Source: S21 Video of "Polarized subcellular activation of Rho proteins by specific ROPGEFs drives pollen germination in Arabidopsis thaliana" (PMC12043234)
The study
ROPGEFs are proteins that switch on ROP GTPases, which are involved in polar cell growth. The authors film living Arabidopsis pollen grains on germination medium and use fluorescent fusion proteins, biosensors and gef mutants to ask what individual ROPGEFs do during germination.

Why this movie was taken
It shows calcium in a pollen grain of gef8-cΔ1, a CRISPR/Cas9 deletion mutant of GEF8; a companion movie (S20) shows wild type (Col-0). The grain expresses the calcium indicator RGeco1 (brighter when calcium rises) from the LAT52 promoter. Single panel, confocal, in vitro on solid agarose medium with 24-epibrassinolide. Intensity is shown in false colour, apparently from dark blue (low) through cyan, yellow and red to white (high); no colour key is given. Frames are about 5 s apart. The printed clock, in minutes, runs from -15.0 to 0.9 relative to a reference frame chosen by the authors. Scale bar 10 µm.

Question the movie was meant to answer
How does the calcium signal in a pollen grain lacking GEF8 vary over time, and where in the grain?

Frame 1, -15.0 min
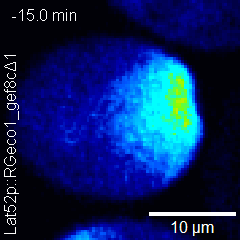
The pollen grain is a tube cell (the vegetative cell) inside a stiff wall, carrying the sperm cells as cargo. To germinate, it must choose one site on its surface and direct secretion, actin and wall loosening there. In pollen tubes, active ROP GTPases at the plasma membrane organise this polarity together with a tip-focused calcium gradient, fed by influx through membrane channels and drained by pumps. ROPGEFs load ROPs with GTP. This grain carries a deletion mutation in GEF8, so the movie probes how its calcium is patterned and timed when that activator is disrupted. LAT52 drives RGeco1 in the vegetative cell, so the signal should mainly report that cell's calcium.

The grain is already polarised 15 minutes before the reference time, with no tube emerging. RGeco1 is brightest just beneath the surface at one pole and grades over roughly 10 µm into a dim remainder. A broad calcium-rich domain can therefore exist in this mutant, probably at the prospective germination site. RGeco1 is read by intensity alone, however, so cytoplasm crowded into that pole, with more indicator and fewer organelles excluding it, could produce part of this gradient. Rapid rises and falls in later frames would argue for calcium itself.

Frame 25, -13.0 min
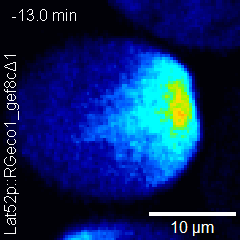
The mutant grain's polar calcium falls and then recovers at the same site, so the domain fluctuates without moving. RGeco1 at the pole loses its brightest zone within about 20 s, stays low for roughly a minute, then climbs again between about -13.6 and -13.1 min to slightly above its starting level. Cytoplasm could hardly leave and refill the pole that fast without the grain changing shape, and the far side stays dim throughout, so these swings favour real calcium changes; the standing gradient may still partly reflect crowded cytoplasm.

The peak beneath the plasma membrane is restored first, and by -13.0 min the raised signal extends deeper as a tapering wedge. That order fits influx through channels at the pole, with calcium spreading inward until pumps and buffers limit it, though release from internal stores is possible. Disrupting GEF8 therefore does not abolish localised calcium rises in this grain. No tube has emerged.

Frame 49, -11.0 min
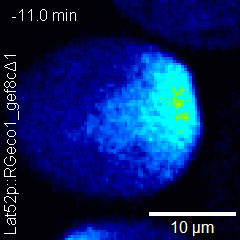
The mutant grain keeps calcium raised at the same pole, but the level there swings about a lower mean. RGeco1's subsurface peak loses much of its gain within about 10 to 15 s, by -12.8 min, rebounds between -12.3 and -12.0, almost vanishes again at -11.8, and only partly recovers, so that by -11.0 a few scattered spots remain. The initial fall is about as quick as the earlier drop but shallower. Influx at the pole is probably being throttled and restored repeatedly, rather than fading steadily against pumps and buffers.

The inner wedge does not retreat with the peak. It still reaches toward the grain centre, while its ragged edge changes shape from frame to frame. That weakens my earlier reading of the wedge as calcium spreading inward: part of it is probably indicator-rich cytoplasm threading between organelles and being rearranged by streaming, which intensity alone cannot separate from calcium. The opposite side stays dim and the grain outline is essentially unchanged, so polarity persists without a visible tube.

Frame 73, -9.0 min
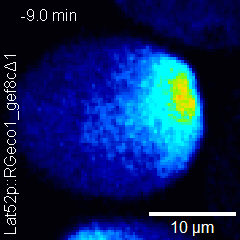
The mutant grain's polar calcium goes on rising and falling irregularly around the same mean. RGeco1's subsurface peak rebounds strongly by -10.8 to -10.7 min, fades to a few spots by -10.0, returns within about 5 s at -9.9, sinks again at -9.6, then recovers to a high level at -9.0 without exceeding the first rebound. A neighbouring grain brightens around -10.3 to -10.0 min while this one fades, which argues against focus or illumination drift. The uneven swings probably reflect shifting balance between channel influx and pump removal, so the mutant can still generate repeated local calcium rises.

The final peak occupies a compact patch within the broader polar domain, while the inner wedge becomes thinner and patchier. Calcium near the membrane and signal in the interior are therefore changing separately, which supports streaming and organelle rearrangement as contributors to the wedge. The middle of the pole also bows outward by about 0.5 µm, against 0.2 µm on the flank, at similar calcium levels; its wall may be starting to yield. The opposite side stays dim and no tube has emerged.

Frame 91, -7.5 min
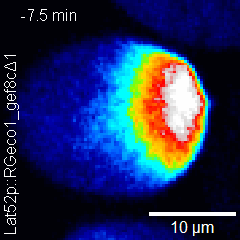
The mutant grain's polar calcium system switches from small fluctuations to a large surge. RGeco1 keeps a modest subsurface patch that wavers and strengthens only slightly up to -7.6 min. Then, within a single frame interval of about 5 s, it reaches the top of the display scale at -7.5, so the true peak may be higher. Such a fast rise fits many membrane channels opening together, possibly amplified by store release. High calcium now extends almost 9 µm inward with a fairly even front, suggesting spread through the polar cytoplasm. The far side stays dim, so buffers and pumps probably confine it, while the neighbouring grain has dimmed, arguing against brighter illumination.

The grain surface began to change before the surge: the pole becomes slightly pointed beside the patch and shifts outward by roughly 0.7 µm, while the flank moves less than 0.2 µm. The wall is probably yielding there, and stretch-activated channels could link yielding to influx, though this is a guess. Glow may exaggerate the final bulge. There is still no clear tube.

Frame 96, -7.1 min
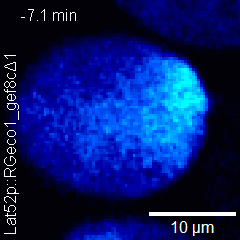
The mutant grain ends its calcium surge within about 25 s, and some of the calcium spreads inward as the polar store empties. RGeco1 at the pole drops fastest between -7.4 and -7.3 min. Meanwhile its intermediate level advances some 2 to 3 µm toward the centre and the far half brightens faintly before everything dims. Spread during decline fits diffusion from a source whose influx has largely stopped, with pumps and buffers then clearing calcium throughout; calcium-inhibited channels could explain the shutdown, but that is a guess. I earlier credited confinement to buffers and pumps, but the dim far side was partly just delay. The lower neighbour brightens slightly at the end, so lost focus or illumination is unlikely.

The last calcium peak shrinks to a small patch behind the pointed surface, suggesting influx persists longest there. The point remains after the signal fades, so glow did not create it, but it has not visibly grown into a tube.

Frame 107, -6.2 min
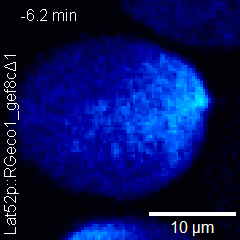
The mutant grain clears calcium left by the surge while its pole keeps firing weaker pulses, so influx was interrupted rather than shut off for good. RGeco1 at the pole dims by -6.9 min, jumps broadly at -6.8, sags, then jumps again at -6.4; each pulse rises within about 5 s and is mostly gone 5 to 10 s later. Only the pole brightens in them, so they are probably brief openings of channels there. Neither approaches the surge, perhaps because channels or stores are still recovering. The far half keeps darkening and the inner signal retreats several micrometres toward the pole, consistent with pumps and buffers outpacing this weaker supply. The lower neighbour brightens meanwhile, so bleaching or lost focus is an unlikely cause.

The remaining peak narrows from a broad polar band to the cytoplasm just inside the pointed surface, which has sharpened and moved outward by a few tenths of a micrometre. Calcium entry is probably becoming concentrated where the wall yields, although cytoplasm packed into the point could add to the signal. This is still a small bulge, not a tube.

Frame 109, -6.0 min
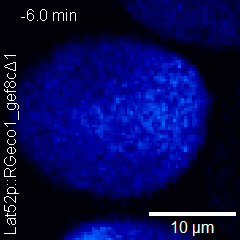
The mutant grain's calcium supply at the pole almost stops, and within about 10 s the membrane-side peak collapses. RGeco1 fades first just inside the pointed surface, by -6.1 min, while the broader polar band still holds; by -6.0 min the band has also fallen to scattered weak spots. The cytoplasm beneath the point is now dimmer than that a few micrometres inside, reversing the usual gradient. Loss from the membrane inward fits influx stopping while plasma-membrane pumps keep exporting calcium, with leftover calcium cleared more slowly inside.

The faint point remains, so cytoplasm packed there cannot alone explain its earlier brightness, and the focused entry I proposed at -6.2 was brief. The speckled inner wedge is probably near the resting distribution of indicator-rich cytoplasm. The lower neighbour dims too, so a small focus change may contribute, but the steady far half and upper neighbour argue against a general loss of signal.

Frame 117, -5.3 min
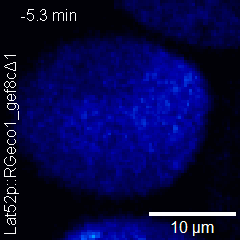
The mutant grain falls into its quietest calcium state so far, as removal keeps outpacing supply at the pole. RGeco1 drains from the polar band and inner wedge over about 25 s, reaching a low near -5.6 min with only a shallow polar gradient. A faint rebound just inside the pole at -5.4 min is largely gone by -5.3; it is barely above the noise, but its position fits a brief, weak influx. Channels or stores may still be recovering from the surge, or channel activation at the membrane may have lapsed; the movie cannot separate these.

I called the inner wedge close to resting at -6.0, but its further loss suggests it still held leftover calcium, with pumps and buffers clearing it more slowly than at the membrane. The far half also darkens slightly, so a small optical contribution is possible, though the lower neighbour recovers. No tube has emerged, and the grain shows no clear outward growth during this lull.

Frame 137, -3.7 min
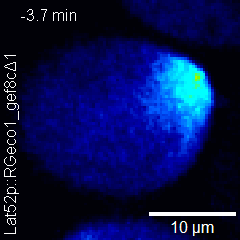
The mutant grain's calcium system recovers from its lull and restarts at the same pole, but centred on a new part of it. RGeco1 is nearly even across the grain at -5.1 min, then a polar patch returns by -4.8, strengthens by -4.3 and sags at -3.9. It climbs steeply within about 10 to 15 s to -3.7, the highest of this interval though below the brief pulse at -6.8. The peak lies just beneath the membrane and grades inward over about 8 µm, which again fits influx through channels there, now probably recovered enough to open together. The lower neighbour does not brighten during this last rise, so brighter illumination is unlikely.

The patch now sits under the shoulder, roughly 2.5 to 3 µm along the surface from the point where the last pulses focused, but within the earlier domain. Something other than sustained high calcium probably remembers the pole, perhaps membrane-bound polarity proteins, while the exact entry site is reset. The near-even low also means crowded cytoplasm contributed less to the standing gradient than I allowed earlier.

The shoulder moves outward by about 0.3 µm by the dim trough at -3.9, when glow cannot explain it, and seemingly further during the final rise, so the wall there is probably yielding. The far half stays dim and no tube has emerged.

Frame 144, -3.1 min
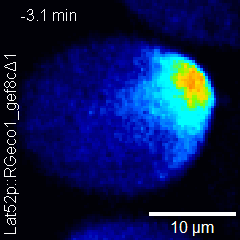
The mutant grain's calcium supply falters and then restarts more strongly, so the rise at -3.7 min was a brief pulse rather than the start of a sustained surge. RGeco1 at the pole sags by -3.5, jumps within about 5 s at -3.4, and keeps climbing to its highest level since the surge at -3.1. The peak under the membrane gains little in the last 5 s, below the top of the scale, while the zone behind it is still filling, so influx there is probably nearing balance with removal. A first pulse may have primed channels or refilled stores for the second, but that is a guess.

The high-calcium patch starts small just inside the membrane of the shoulder and enlarges in place, while intermediate levels extend along both flanks and about 11 µm inward. This again fits a local source with diffusion outward, although the patchy inner edge suggests organelles shape the path. The far half stays dim and the lower neighbour does not brighten in step, so the rise is local.

The shoulder keeps most of its outward shift during the sag, so glow did not create it, and edges out perhaps 0.2 µm more as calcium climbs. A thin, dim spur also lengthens from the old point to about 1 µm; a fine protrusion, leaked cytoplasm and adhering material cannot be told apart. No tube has emerged.

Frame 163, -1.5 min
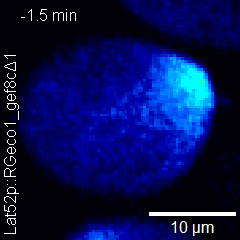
The mutant grain's calcium supply holds near its new high for about 40 s, then steps down without shutting off. RGeco1's subsurface peak sags only slightly until -2.4 min, supporting a near-balance between influx and removal. It then shrinks in place within about 10 s, between -2.4 and -2.3, and stays at a moderate level with small wavering until -1.5. So abrupt a step fits a group of channels closing together, rather than a slow loss of drive, though this is a guess.

Unlike the collapse at -6.0, which emptied the membrane side first, this decline keeps its maximum just inside the membrane while the flanks and interior fade around it. That pattern fits channels still admitting calcium at a reduced rate, with pumps and buffers limiting how far it spreads. Faint inner patches reach toward the grain centre at -2.6 to -2.3 as the peak shrinks; leftover calcium or streaming cytoplasm could explain them.

The lower neighbour does not dim in step, so bleaching or lost focus is an unlikely cause. The shoulder stays where the last rise left it although its signal has fallen by about a third, so that advance was real, but it goes no further. No tube has emerged.

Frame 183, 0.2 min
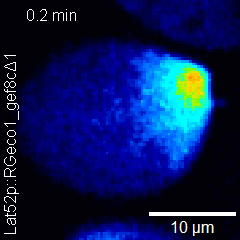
The mutant grain's calcium supply strengthens again in two steps. RGeco1 at the pole dips slightly at -1.3 min and recovers by -0.9, then steps up between -0.7 and -0.5, pauses, and climbs again to a strong peak at about 0.0 that holds at 0.2, well short of the surge. The whole climb takes some 40 s, which suggests influx gaining gradually on removal, rather than many channels opening at once. The lower neighbour shares the small early dip and rebound, so focus may contribute there, but it stays dim as this grain's main rise begins, and the far half scarcely brightens.

After the peak levels off, intermediate calcium keeps spreading along both flanks and inward to about 9 µm, as expected when diffusion lags a sustained source. The maximum stays beneath the shoulder, where calcium entry restarted after the lull, and has not returned to the point. That shoulder looks squarer, its upper part having moved out by about 0.2 to 0.3 µm while the flank has not, probably from further slight wall yielding, though glow could exaggerate it. No tube has emerged at the authors' reference time.

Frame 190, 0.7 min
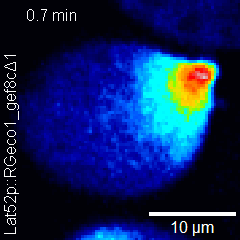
The mutant grain's wall now appears to yield at the calcium-rich shoulder, starting what is probably tube emergence. After a brief dip at 0.3 min, the shoulder advances about 1 µm by 0.7, becoming a small nub while the adjacent surface stays put. That local shape change is hard to attribute to glow, and supports the wall yielding I only suspected at 0.2. Turgor is probably pushing out wall softened by local secretion.

Over the same 25 s, RGeco1 climbs from moderate to near the top of the scale, approaching the surge, and its maximum follows the advancing shoulder. Calcium and outgrowth rise almost together, so the movie cannot say which leads: stretch could open channels, or calcium could promote secretion. Intermediate calcium extends farther inward, consistent with spread from a stronger source, while most of the far half stays dim. The lower neighbour also brightens, so focus may contribute slightly. GEF8 disruption has not prevented this local outgrowth.

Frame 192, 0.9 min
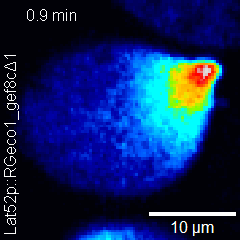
The mutant grain keeps calcium high while its wall continues to yield, so the nub becomes a more convincing start of a tube. In about 10 s the nub advances a further 0.3 to 0.5 µm, similar to its recent pace, and the surface just beside it now curves inward, setting it off from the grain body. Turgor probably drives this, with secretion supplying new membrane and wall material.

RGeco1's maximum stays near the top of the scale and shifts outward into the nub, so calcium entry is probably following the growing surface, as at a pollen tube tip. The peak barely strengthens, yet moderate signal broadens behind it and faint patches reach the grain centre. That fits diffusion lagging a sustained source, although streaming may shape the patches.

Most of the far half stays dim. The movie ends here, so it shows that this gef8 mutant grain can focus calcium and begin outgrowth, not whether a stable tube follows or how its timing compares with wild type.

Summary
A germinating pollen grain must focus calcium entry, secretion and wall loosening at one site, so that turgor can push out a tube there. ROPGEFs activate the ROPs that help set this polarity. This gef8 mutant grain is polarised from -15.0 min, with RGeco1 brightest beneath one pole. Its calcium then fluctuates irregularly: small rises and falls until -7.6, a surge at -7.5 that reaches the top of the scale within about 5 s, brief pulses at -6.8 and -6.4, and near-collapse at -6.0, deepening by -5.6. It restarts at the same pole but under a shoulder beside the earlier focus, is high from about -3.1 to -2.4, steps down, and climbs to a focused maximum at 0.7 to 0.9 as a nub grows out. Each large rise probably reflects influx outrunning pumps and buffers, with diffusion carrying calcium inward.

Compared at similar polar calcium, the pole surface lies nearly 2 µm farther out at about -2 than at about -14, against roughly 0.6 µm on the flank. The point moves out mainly between -11 and -7.6, the shoulder mainly between -6 and -3. This suggests gradual local wall yielding, although slight grain movement could contribute.

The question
The movie answers this clearly for one grain. Calcium varies in irregular pulses, with rises and falls lasting from one 5 s frame to about 40 s, and the strong changes stay in the polar third to half; the far half stays dim apart from faint spread after the surge. The frames at -15.0, -7.5, -6.0, -1.5 and 0.9 show a broad domain, surge, near-loss, return and focusing into the nub. It answers only partly what losing GEF8 does. Intensity of a single-wavelength indicator gives relative changes, and the scale saturates. The companion wild-type grain (S20) also has a fluctuating polar signal, but never drops clearly below its starting level, and emerges with a saturating burst at about 0.2 min that then spreads through the whole grain. The two display scales may differ, and one grain of each cannot show that GEF8 causes the difference. In other wild-type Arabidopsis pollen, small oscillations, a resting phase and large oscillations precede protrusion (PMC11136663), so a lull need not be a mutant defect. The mutant can pattern calcium and begin outgrowth; altered timing or frequency needs several grains of each genotype.

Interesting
1. The grain makes a faint point at the surface before the surge, yet the nub emerges about 3.5 µm away. A weak spur remains at the point at 0.9. The mutant may have tried and abandoned a first site; this is a guess, since the spur could be leaked or adhering material. Membrane and wall dyes, with wild-type counts, would test it.

2. The strongest early rise is broad and brief, with no prompt outgrowth, whereas the shoulder's advance and nub emergence accompany more compact, sustained rises. Focus and duration may matter more than amplitude here. Confidence is low from one grain, and the wild-type grain emerges with a very large burst. Optogenetic calcium entry of varied size and duration would test it.

3. The gradient nearly vanishes by -5.6 and returns at the same pole, but with its maximum shifted 2.5 to 3 µm from the point to the shoulder, where the nub later forms. Polarity memory probably outlasts high calcium while the exact site can be reset; I am moderately confident. Imaging RGeco1 with a ROP activity sensor or other GEFs would show whether they persist and move first.

